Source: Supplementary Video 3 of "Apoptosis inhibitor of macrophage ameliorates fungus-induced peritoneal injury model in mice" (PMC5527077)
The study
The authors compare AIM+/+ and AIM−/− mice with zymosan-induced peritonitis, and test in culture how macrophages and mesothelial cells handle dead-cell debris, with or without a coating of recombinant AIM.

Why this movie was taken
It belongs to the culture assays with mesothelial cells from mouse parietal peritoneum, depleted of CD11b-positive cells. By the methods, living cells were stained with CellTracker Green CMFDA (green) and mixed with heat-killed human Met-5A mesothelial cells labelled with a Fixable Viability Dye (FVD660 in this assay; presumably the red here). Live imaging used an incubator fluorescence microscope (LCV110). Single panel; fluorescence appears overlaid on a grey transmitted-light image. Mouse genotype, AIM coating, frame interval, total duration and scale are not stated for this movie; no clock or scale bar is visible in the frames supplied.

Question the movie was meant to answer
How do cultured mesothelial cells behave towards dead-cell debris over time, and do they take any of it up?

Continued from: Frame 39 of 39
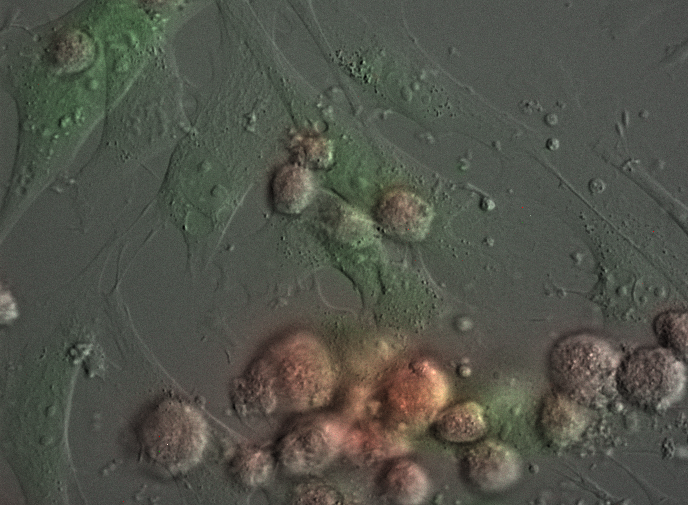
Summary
Cultured mesothelial cells adhere to killed cells and move them by spreading and contracting, probably through actomyosin, and they keep dividing among the debris. No clock is shown, so times are frame numbers. Contacts exist from frame 1, but they differ in strength: by frame 5 a loose body has joined the upper group, and by frame 10 a CMFDA-rich cell glides off one killed body while keeping others. By frame 16 a living cell leaves the lower cluster, whose bodies show no obvious loss of bulk. Around frames 19-24 one cell curves into a cup-like pocket, while its neighbour rounds up, then pinches in two at frame 25; its daughters re-spread by frame 28 and have parted by frame 35. The pocketed body is still distinct at the edge in frames 28-30. The large left-hand cell meanwhile carries two bodies across its surface toward and past its nucleus (22-33). Another cell rounds up by frame 33 and cleaves by frame 35, and its daughters re-spread by frame 39. A rounded pair that flattens together at the upper edge in frames 1-5 was probably a further division. Most of the lower cluster persists to the end. The system looks like repeated gripping, gathering and release, not steady clearance.

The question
The movie answers partly. It clearly shows behaviour toward debris: attachment and carrying (frames 10 and 14), gathering (2-5 and 14), surface movement (22-33 and 35-37) and release (10, 16 and 33-35). Some of the contraction in frames 19-24 was rounding for division, so it should not be counted as a response to debris. Uptake is not demonstrated. The best candidate is the pocket in frames 22-24, but closure is never visible and the body remains full-sized in frame 30. The pale body pressed into cytoplasm in frame 39 is unresolved. Small dye-positive pieces held by CMFDA-rich cells (frames 1-14) could include bites or internalised fragments, but depth is uncertain. AIM is reported to bind dead cells in the peritoneum and enhance their clearance (PMC6223838), but without known AIM coating or genotype, or a matched control (the paper's other two videos are not identified as one), nothing here tests that effect.

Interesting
First, the cup-like pocket opens without visible uptake (frames 22-30). Engulfment may stall on large cargo, although astrocytes, also non-professional phagocytes, are reported to collect and engulf whole dead cells (PMC3312890). I am moderately sure that it opens, and unsure why. Confocal imaging of membrane and actin, with killed cells and smaller fragments compared, would test this.

Second, two cells divide while near or touching debris (frames 19-28 and 30-39), and no daughter visibly encloses a killed body; one daughter of the first division later pulls away from a body it overlapped. Mitotic rounding might loosen cargo, since focal adhesions are dismantled at mitotic entry in other cells (PMC9106588). Both divisions are nearly certain from shape; an effect on cargo is a guess. A nuclear reporter and measured contact times across many divisions, with and without cell-cycle arrest, would test it.

Third, several rounded bodies carry CMFDA signal, some together with viability dye (frames 1, 10 and 22). This could be living cytoplasm above or below them, dye transfer, or dying mouse cells among the debris. My confidence is low. Optical sections, a human-specific surface marker and an unlabelled-cell control would separate these.

